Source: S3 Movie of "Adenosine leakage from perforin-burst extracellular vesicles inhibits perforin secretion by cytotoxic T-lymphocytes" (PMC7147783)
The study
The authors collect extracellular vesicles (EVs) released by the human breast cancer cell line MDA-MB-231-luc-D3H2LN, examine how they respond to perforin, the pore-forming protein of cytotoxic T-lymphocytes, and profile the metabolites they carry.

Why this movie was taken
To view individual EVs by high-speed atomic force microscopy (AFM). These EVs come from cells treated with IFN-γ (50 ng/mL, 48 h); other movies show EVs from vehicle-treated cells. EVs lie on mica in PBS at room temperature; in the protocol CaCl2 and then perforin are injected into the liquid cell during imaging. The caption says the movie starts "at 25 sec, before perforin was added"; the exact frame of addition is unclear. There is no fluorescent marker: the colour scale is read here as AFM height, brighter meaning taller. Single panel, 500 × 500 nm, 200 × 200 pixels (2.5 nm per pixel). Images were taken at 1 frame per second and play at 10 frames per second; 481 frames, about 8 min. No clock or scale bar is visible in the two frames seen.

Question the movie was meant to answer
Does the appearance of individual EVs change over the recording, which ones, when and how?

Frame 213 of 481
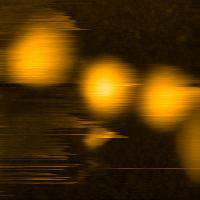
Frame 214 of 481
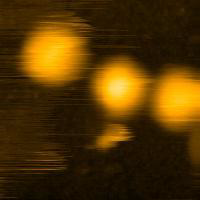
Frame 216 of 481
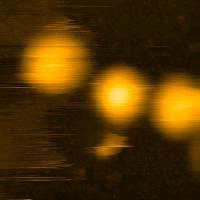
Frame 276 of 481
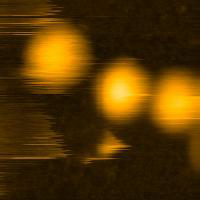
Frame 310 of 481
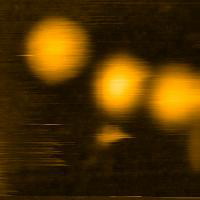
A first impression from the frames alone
One vesicle fails in separated, accelerating stages while its neighbours stay domed. Seen in frames: the middle vesicle starts as the tallest. It drops once (about 186-213), holds a plateau to about 345, sinks slowly until it is lower than both neighbours, sags within about 7 s (450-457), rests as a closed low mound for about 8 s, then tears at about 466 and flattens in seconds. The neighbours in the same scans keep their domes, so the height scale and tip cannot explain the whole change. Inference: this looks like a chain of metastable states (adhesion change, partial volume loss, closed collapse, membrane rupture), not a single lytic event. Perforin, adhesion to mica and tip fatigue all remain possible causes.

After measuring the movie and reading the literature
A vesicle sinks in steps before tearing open
One of three neighbouring vesicles lost height in separate steps over about five minutes, rested for about eight seconds as a low mound with no visible tear, and then tore open; one other vesicle also sank in steps, but two burst without sinking first and slow sinking also occurs without perforin.

What is not tested comes first. No movie gives an equal-length, perforin-free recording of IFN-γ EVs, a change of tapping force, or a leakage marker. The cause of the stages is therefore open.

What is seen is clear. The middle vesicle stands near 71 nm to about frame 182, drops to 62 nm by 214, holds near 61-62 nm to about 345, sinks to 47 nm, sags to 31 nm between 449 and 457, rests near 29 nm with no visible tear, and tears from 466-467. A floor of about 4 nm remains, which I infer is one bilayer. Two neighbours under the same tip stay at about 52-57 nm. Piecewise lines beat smooth curves, with and without division by the neighbours. 'Accelerating' is only roughly right, since sinking slows after about frame 400.

During the sag, volume relative to the neighbours falls from 0.81 to 0.59 before a tear is visible; leakage is inference. I cannot say the first drop is spreading: its volume change is nil or 7%, depending on the baseline, and the vesicle's own half-height area hardly changes.

How often? I tracked 9 perforin-exposed EVs. Five failed, two of them in steps: this one and one in S5, which goes 50.5, 41.5, 37.3, then 18.2 nm beside a stable neighbour. The S5 event captioned as a burst is a mound without visible tear in the last four frames, while a particle appears to its right. Both S2 EVs tore without a tracked pre-sag, and one S4 EV collapsed in a single step. The full sequence to a tear is seen once in nine. The first S5 step loses volume without widening, so even the two staged cases differ.

The perforin-free control matters most. In S1 the tallest EV sinks from 53.2 to 40.8 nm while widening. None of three S1 EVs collapsed or tore, but S1 is shorter and of vehicle EVs. Its curve also prefers a piecewise fit, so that test alone does not mark perforin. Volumes are fragile: an intact S4 EV lost 18% with little height change.

The paper reports shrinkage then bursting for this vesicle and shows the mound in Fig 1B, but skips from -25 to 431 s. It treats these as two mechanisms and concedes setting-dependent destruction. Flattening and rupture of adsorbed vesicles are established. What remains new is the time course of one vesicle, a partial repeat, and the control's flattening.

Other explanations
1. Ca2+- or mica-driven flattening and rupture without perforin (about 30% as the sole cause). For: S1 flattening; flattening then rupture is standard for adsorbed vesicles. Against: 0 of 3 S1 EVs collapsed or tore in 307 frames. That control is shorter, at another scan size, and of vehicle EVs.

2. Tapping-force damage (about 35% as a contributor; not excluded). For: the authors write that EVs were destroyed depending on AFM settings; B is the tallest; S5's last step coincides with a new particle to the right in frame 141. Against: both neighbours in the same scans survive.

3. Height-scale, offset or tip change (under 5% for the whole height trace). Against: steady background and neighbours. It does affect footprints and volumes: all three S3 footprints vary together by about 10%, and in S4 one intact EV's half-height area falls 435 to 336 px and its volume by 18% while height changes only 5%.

4. A smooth decline without plateaus (under 5%). Rejected in S3 and in S5.

5. Perforin pores cause every stage including the first (about 15%). Not separable from S1.

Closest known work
NEAREST, opened: PMC7147783 (source). Same vesicle, shrinkage then burst. Left as new: the time course with plateaus, the volume estimate at the sag, and the flattening in the perforin-free control.

PMC7396484 (opened at search words): adhered vesicles and EVs flatten to spherical caps; membrane area rather than volume is conserved on spreading; larger vesicles may rupture when adhering. Same physics; no perforin and no time course of one EV failing.

PMC2672037 (opened at search words): AFM of lipid vesicles deforming and rupturing to about 5-7 nm patches on silicon; warns of tip-induced rupture. Same end state; population snapshots at 10-60 min rather than one vesicle at 1 frame/s.

PMC2680641 (search listing only): rupture pathway of POPC liposomes to a bilayer.
PMC6804747 (search listing only): AFM of perforin pores in cell membranes; no EV collapse in the listing.

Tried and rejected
Scale or tip change as full explanation: rejected by stable neighbours and background. Duplicate frames: none. Field jumps at 56-57, 214, 370 and 479 do not coincide with the sag or tear, although 214-216 coincides with the end of the first drop. Smooth decline: rejected by BIC. My earlier contrast, volume-conserving first step against volume-losing sag, is withdrawn as general: it depends on the baseline in S3 and fails in S5. Two S1-S5 tracking attempts crashed; a check replaced them. There, S1 'left' and 'low' are lost after frame 272 (both end on the same coordinates), so S1 comparisons stop at 262; S1 also has a tracking or scan disturbance near frames 40-57. Maximum heights rise at the S2 bursts because a rim remains, so they cannot show bursting; the volume trace does (1.0 to 0.8; 1.0 to 0.64).

